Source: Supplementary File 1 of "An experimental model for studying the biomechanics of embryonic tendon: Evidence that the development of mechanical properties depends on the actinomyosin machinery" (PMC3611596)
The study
The authors culture tendon cells from day-13 embryonic chick metatarsal tendon in fibrin gels held between two fixed pins, making tendon-like constructs, and test what the actin and non-muscle myosin II machinery does in them.

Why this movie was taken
It is one of three live-cell movies of the edge of a gel, treated with 0.1% DMSO (control), 25 µM blebbistatin (non-muscle myosin II inhibitor) or 10 µM cytochalasin (disassembles actin). The file caption does not name the treatment; this is most probably the DMSO control, listed first. Single panel, phase contrast, 20x objective, no fluorescent marker. The coloured dots and lines are manual tracks added afterwards, each following one cell over time. Gels were filmed at a stage called T6, every 5 min for 12 h by the methods; the file has 178 frames, so the exact interval in it is uncertain. No clock or scale bar is visible in the first and last frames.

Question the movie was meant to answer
Do the cells and the gel edge change position over the recording, and how do cells behave relative to one another and to the edge?

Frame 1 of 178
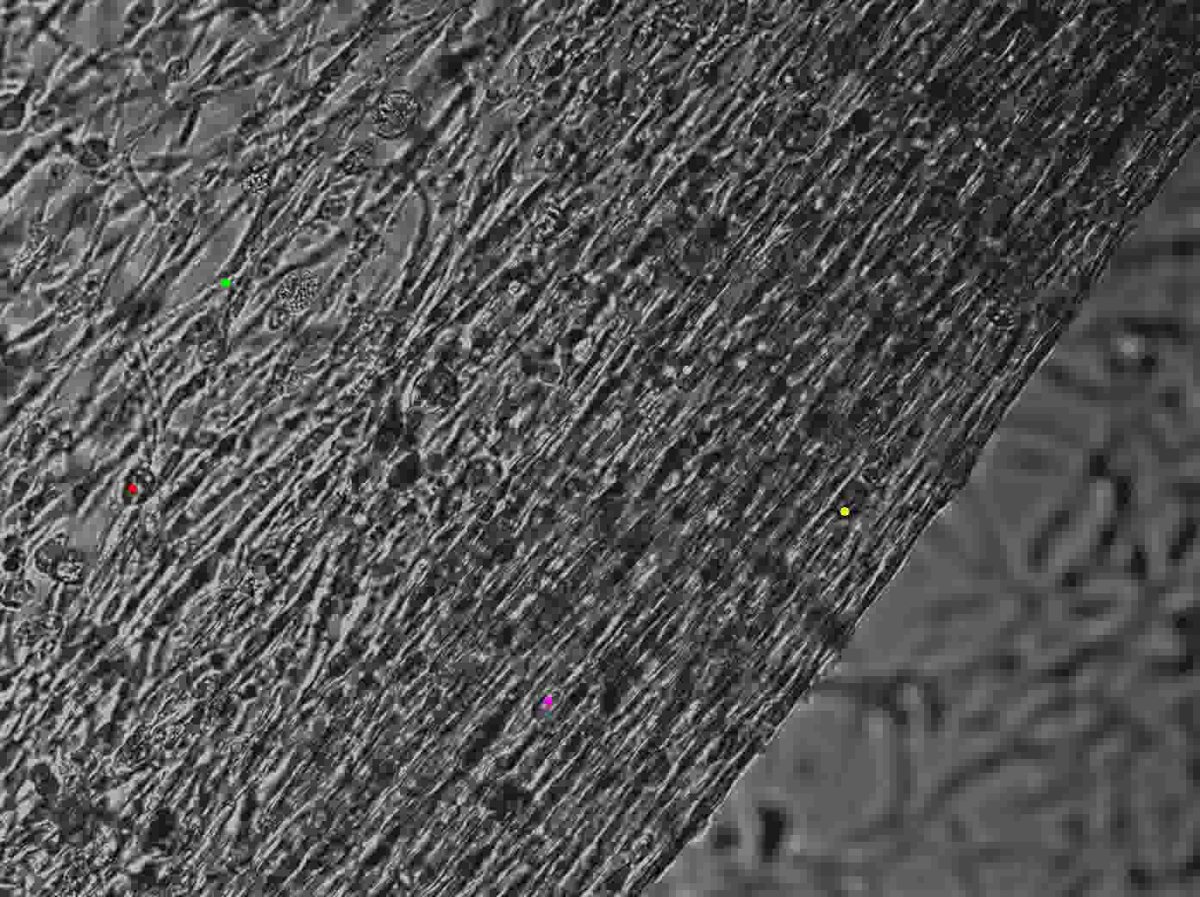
Embryonic tendon fibroblasts are building a tissue here under tension of their own making: they grip the matrix around them through adhesions, and non-muscle myosin II pulling on actin filaments should draw the gel inward. The two pins resist shortening along the line between them, so in constructs like this cells and matrix usually become aligned along that line while the gel narrows across it. In a related system, human stem cells in pinned fibrin gels, T-2 means two days before full contraction, and collagen fibrils replace the fibrin by that point (PMC3611595). If the same naming holds, T6 lies well past it, so this may be continued tightening of a largely collagenous matrix.

The construct is already well organised at the start. Slender cells and fibrous matrix, not separable everywhere by phase contrast, run nearly parallel to a sharp, straight free margin, which suggests tension along it. Packing is tightest beside that margin; deeper in, spindle-shaped cells with long processes cross open gaps among rounded, granular cells. The blurred shapes beyond the margin are probably cells on the dish below the focal plane.

Four cells are plainly marked, two in the dense border and two in the looser interior, one of these a rounded cell and the other at a spindle cell's process. At least one paler mark lies between border and interior. One frame cannot show whether contraction is under way.

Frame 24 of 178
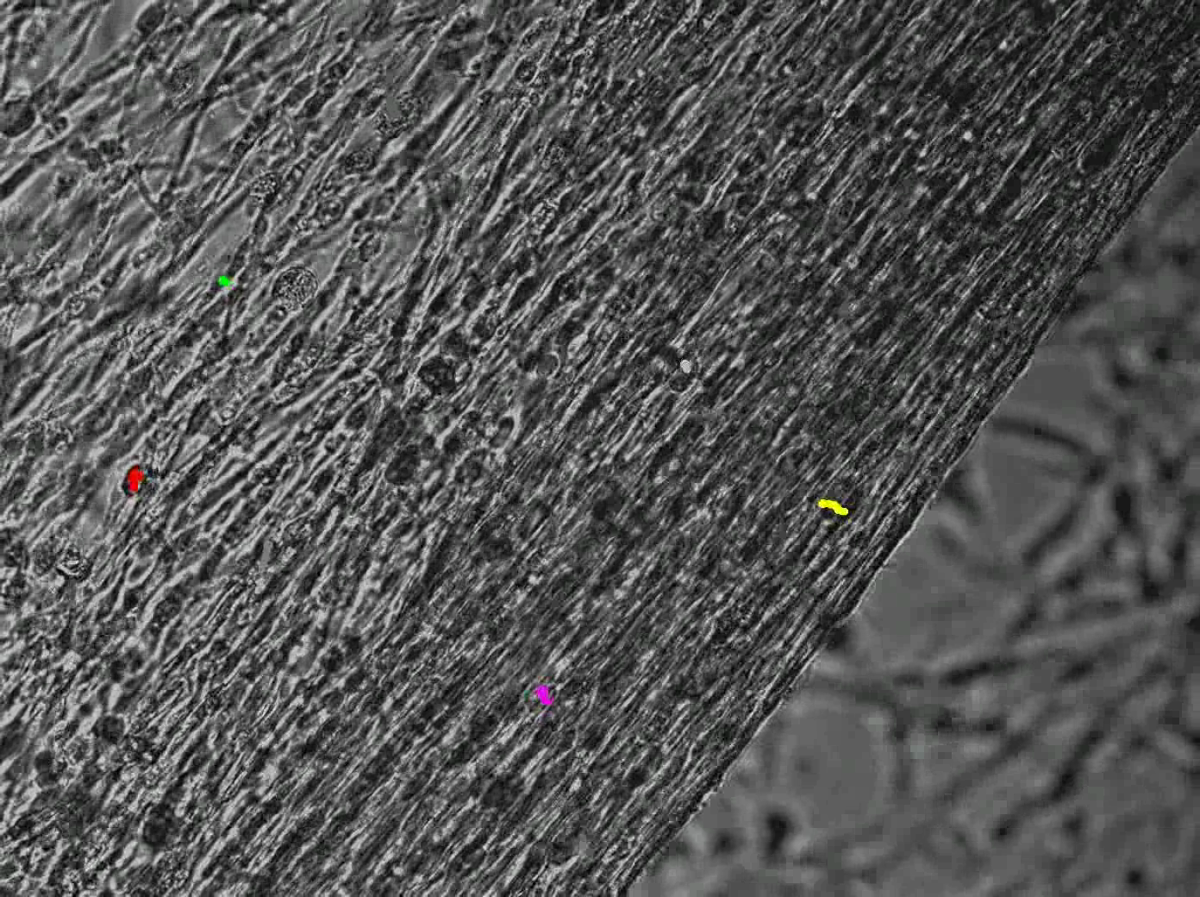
The construct narrows, but in two different steps. Within the first four frames the whole tissue, from border to deepest interior, shifts inward by about a quarter of a large granular cell's width, with a smaller component along the fibres, while cells on the dish stay put. Because every depth moves about equally, this is not compaction. A mechanical settling of the construct, perhaps after handling, or a sudden release at a pin is more probable than a burst of cell contraction.

Afterwards the border creeps only slightly further inward while the interior slides back outward, most in the deepest layers. That brings border and interior closer together, which is what cells pulling on a shared matrix would do: shortening adds up across successive layers, and the outward return may be elastic recoil after the jolt. By the end the margin has retreated slightly and the deepest tissue is nearly back where it began.

The marked cell nearest the margin ends about twice as far inward as the margin and the tissue beside it, whereas the deeper border cell moves with its surroundings. The first may have crawled a little, but a loosely placed mark is at least as likely. The persistent alignment and creep fit an intact contractile system and favour the DMSO control without proving it.

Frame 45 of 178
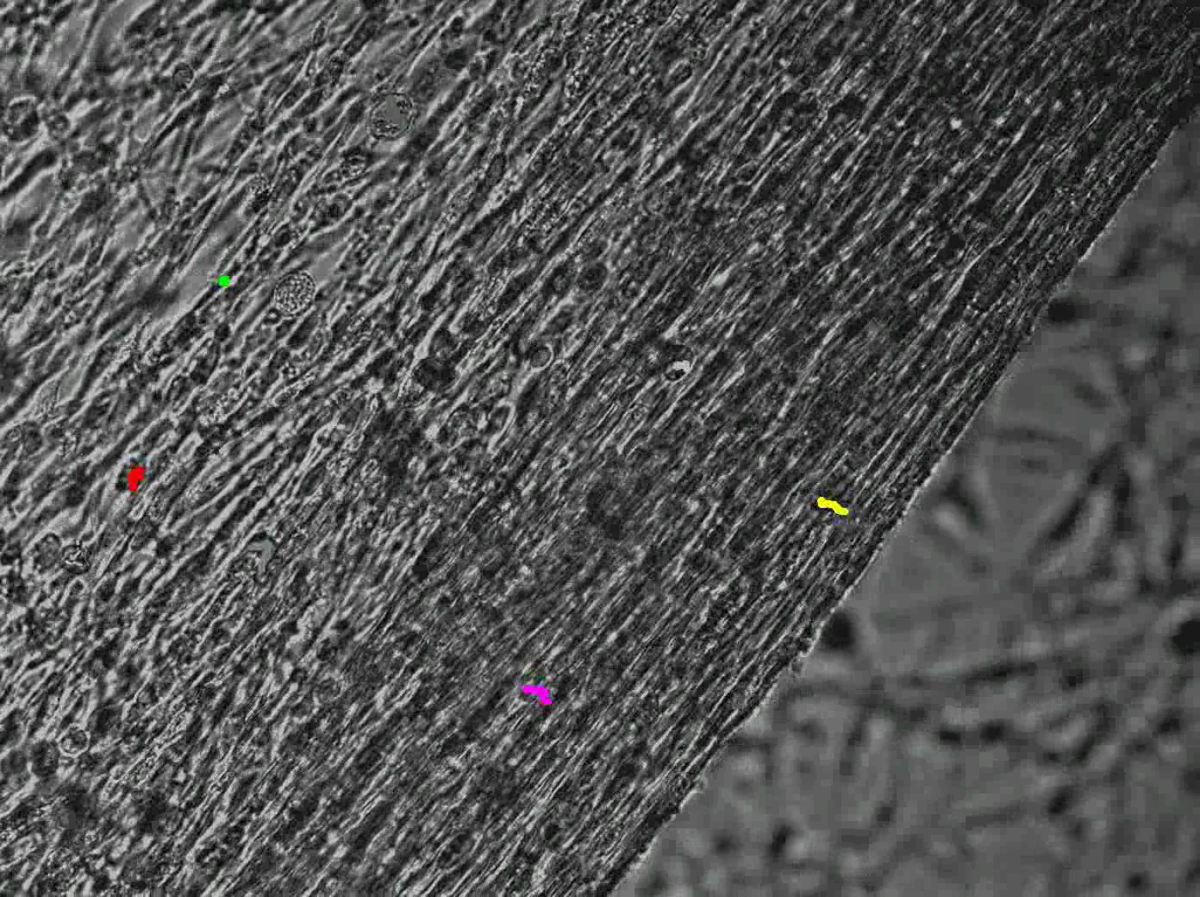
The construct keeps narrowing, and now every layer except the deepest is drawn inward together. The margin retreats about as far as in the previous interval, and the tissue just inside it moves inward by the same amount, with progressively less movement deeper in and almost none in the deepest tissue. This smooth fall with depth is what compaction predicts: actomyosin pull shortens each layer a little and the shortenings add up toward the free side.

The marked cell nearest the margin barely moves, although the cells and matrix around it do. Its mark had run ahead of its surroundings earlier, and they have now caught up, so the pause is better read as uneven marking, or a cell slipping slightly in its matrix, than as a halt of the border. The deeper border cell moves inward with its neighbours, as expected of a passenger. The two plainly marked interior cells shift little.

Border cells and matrix stay aligned, as expected if tension persists between the pins. Cells on the dish rearrange beside the edge and dark rounded bodies are exposed there as the margin draws back, yet several of their longer processes hold position, arguing against stage drift.

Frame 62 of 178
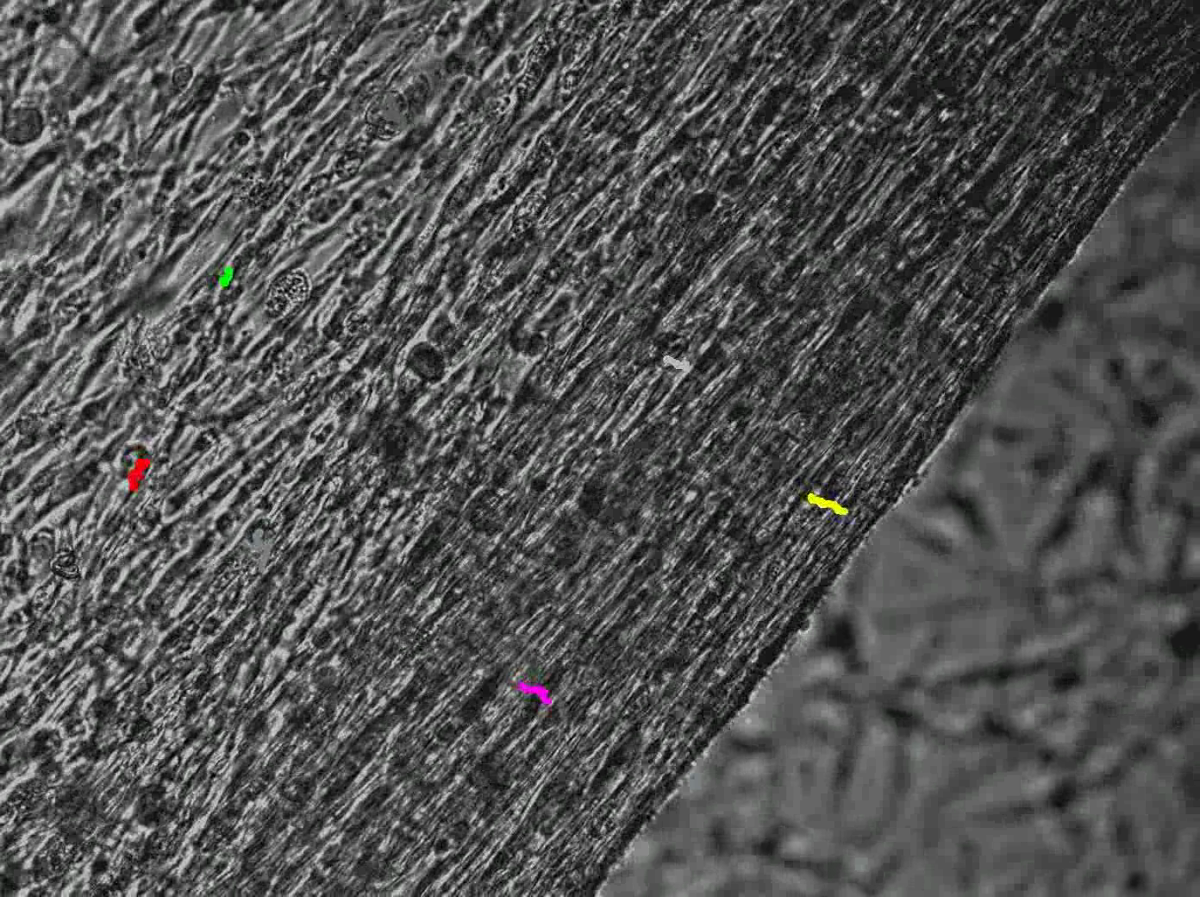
The construct narrows steadily, with border, intermediate and inner layers moving inward together and the deepest tissue lagging. The margin retreats further from the relatively stationary dark bodies on the dish. The marked cell nearest the margin, which had stood still, moves inward again and by the end has covered the same total distance as the tissue around it. The marked cell between border and interior also moves inward, while the deeper border cell moves less than its unmarked neighbours do. These mismatches, in opposite senses in adjacent cells of a smoothly moving tissue, mostly reflect when each mark was updated.

A movement along the fibres now joins the inward one: the tissue at most depths shifts a little toward the upper pin. The rounded interior cell moves lengthwise about as far as the matrix around it, so it is probably carried. The deepest marked cell, on a spindle cell's process, goes somewhat further than its surroundings, where crawling along aligned matrix remains possible. Unmarked features at the same depth keep the same pace, so most displacement is collective, presumably driven by actomyosin traction through the shared matrix.

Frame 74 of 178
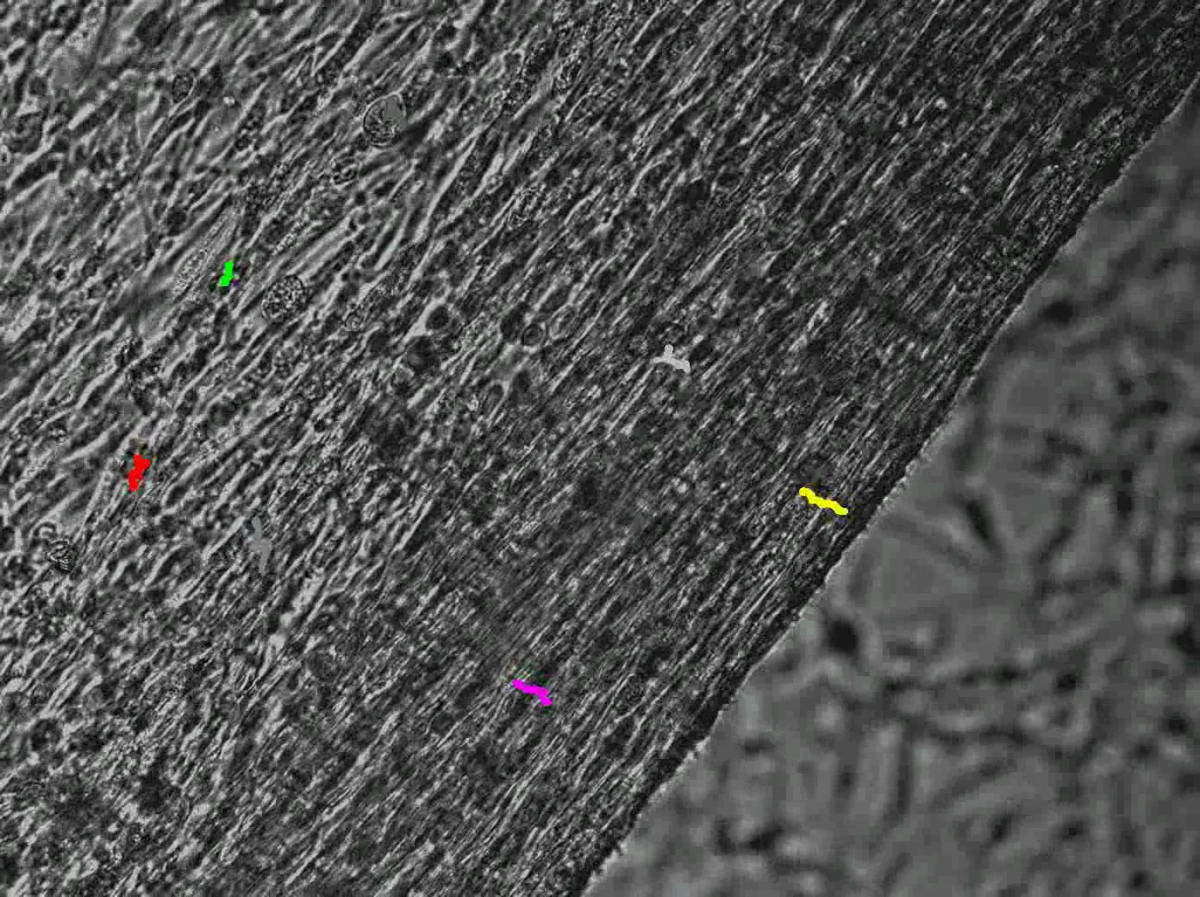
The construct is now narrowing faster: the margin retreats at nearly twice its earlier pace while the dark bodies on the dish do not follow it. The tissue behind it moves inward almost as far through the border and intermediate layers, about half as far around the marked interior cells, and not at all in the deepest part, so the compression is concentrated in the inner tissue. Stronger actomyosin pull or a softer, more yielding matrix could both quicken the narrowing; phase contrast cannot tell which.

The marked border cells step inward late in the interval, but the unmarked tissue beside them moves smoothly throughout. The steps therefore come mainly from how the cells were marked and are not evidence of sudden yielding. The marked cells farther in make small shifts with little net displacement.

Within the tissue, rounded dark bodies become easier to tell apart as their outlines sharpen. The clearest pairs already lay side by side earlier and their spacing hardly changes, so a shift in focus or slight rearrangement explains them better than division.

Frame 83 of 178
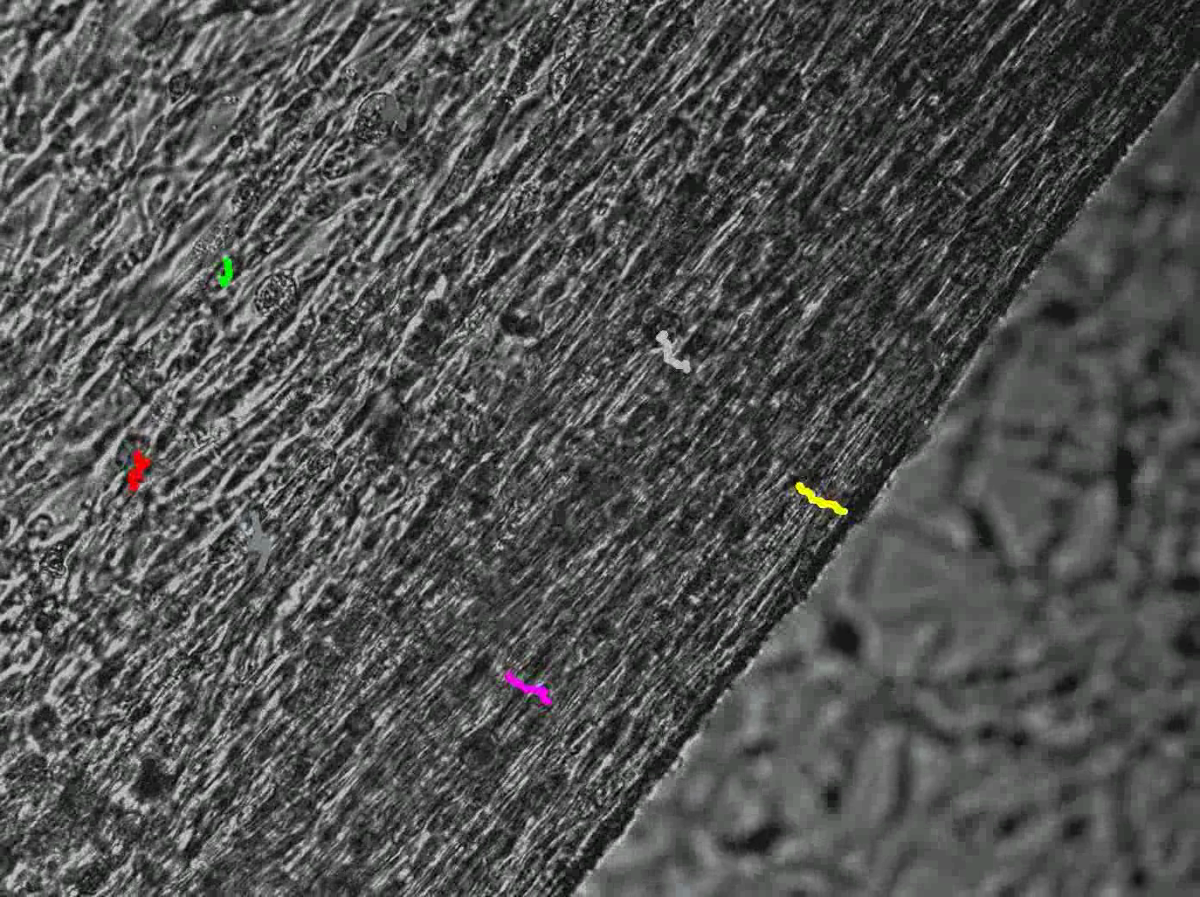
The construct keeps narrowing at its faster pace, and the yielding now reaches deep: border, intermediate and inner tissue all move inward by nearly the same amount, and even the deepest tissue follows at about half the speed. A large granular cell in the interior shifts inward with it. For this interval the whole width is being drawn across more than it is being compressed, as if inner matrix had given way to the pull of layers still deeper and let the outer layers come along.

The two marked border cells move inward by similar amounts, alongside their unmarked neighbours, so I see no layer leading and another following. Two marked interior cells hardly move by their marks although nearby matrix does, which again probably reflects when marks were updated.

Movement along the fibres, toward the upper pin, also strengthens everywhere except in the deepest tissue. The rounded granular cell, deep and probably held by fewer adhesions, shows none of this lengthwise component. Alignment and neighbour relations are kept, so collective transport, most probably under actomyosin tension, remains the best explanation.

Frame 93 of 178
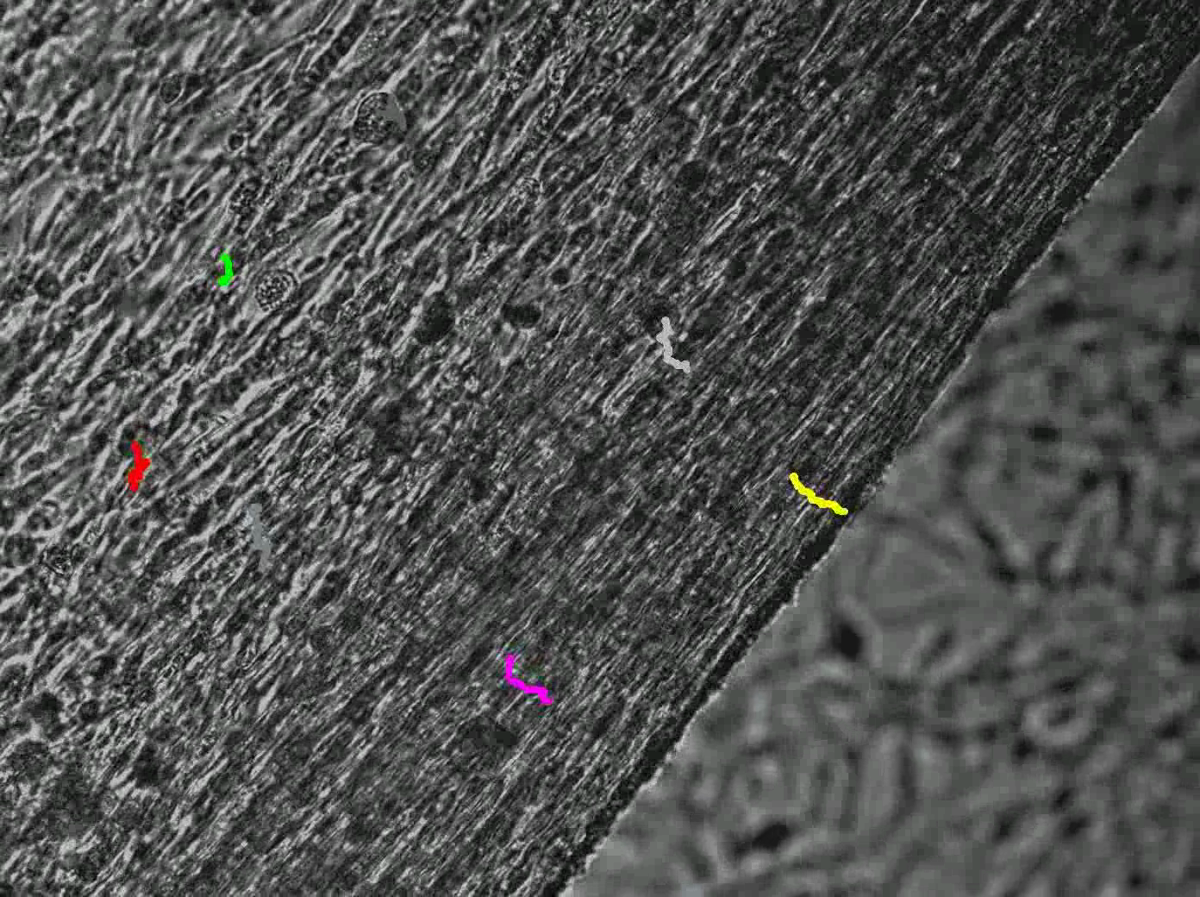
The construct keeps narrowing, and its movement now runs along the fibres as much as across them. The margin draws in as fast as before. Border and intermediate tissue moves inward and toward the upper pin by similar amounts, the inner layers slide mostly lengthwise, and the deepest tissue, with its large granular cells, barely moves. The deeper border cell follows this oblique path, adding lengthwise travel to its inward course; the marked cell nearest the margin does so by a smaller amount. Bodies on the dish do not follow, and depths differ, so drift cannot explain the pattern.

The pins fix the construct's overall length, but stronger actomyosin pull in one stretch could shorten it while another lengthens, dragging cells and matrix together. Unmarked cells and matrix at one depth move at almost the same rate, so contact-guided crawling by individual cells is not needed to explain it. My earlier emphasis on cross-fibre compaction therefore needs widening: the tissue also slides lengthwise, and does so more in its intermediate layers than at its free edge or its deepest part.

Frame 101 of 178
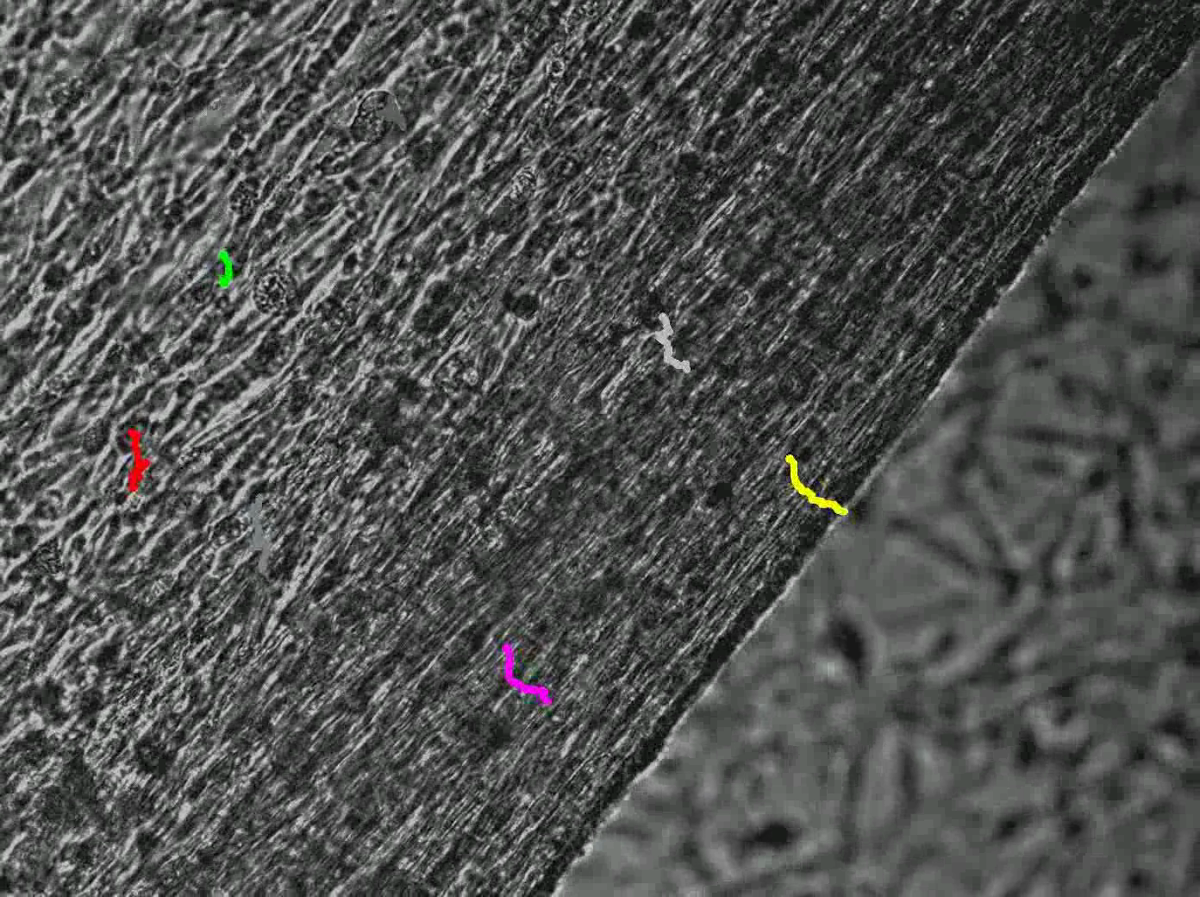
The construct is still narrowing, with border and intermediate tissue moving on one oblique course, slightly more inward than along the fibres. Inner tissue moves about half as far and the deepest tissue hardly at all, so the layers nearest the interior's large granular cells are being compressed and sheared. Dark bodies on the dish do not follow the margin.

The marked cell nearest the margin takes the largest step, turning obliquely and covering more ground than the margin beside it. The unmarked tissue around it does not speed up to match, so this is a mark catching up, or a brief crawl, more probably than a border shearing past the layers beneath. The deeper border cell moves like its surroundings. One rounded interior cell takes the same oblique heading while the deepest marked cell shifts little, in keeping with the fall in movement with depth.

Separate tracks lengthen together in small jumps, which probably reflects how often positions were marked. The tissue between them creeps evenly, as expected if a steady actomyosin pull is working against a slowly yielding matrix.

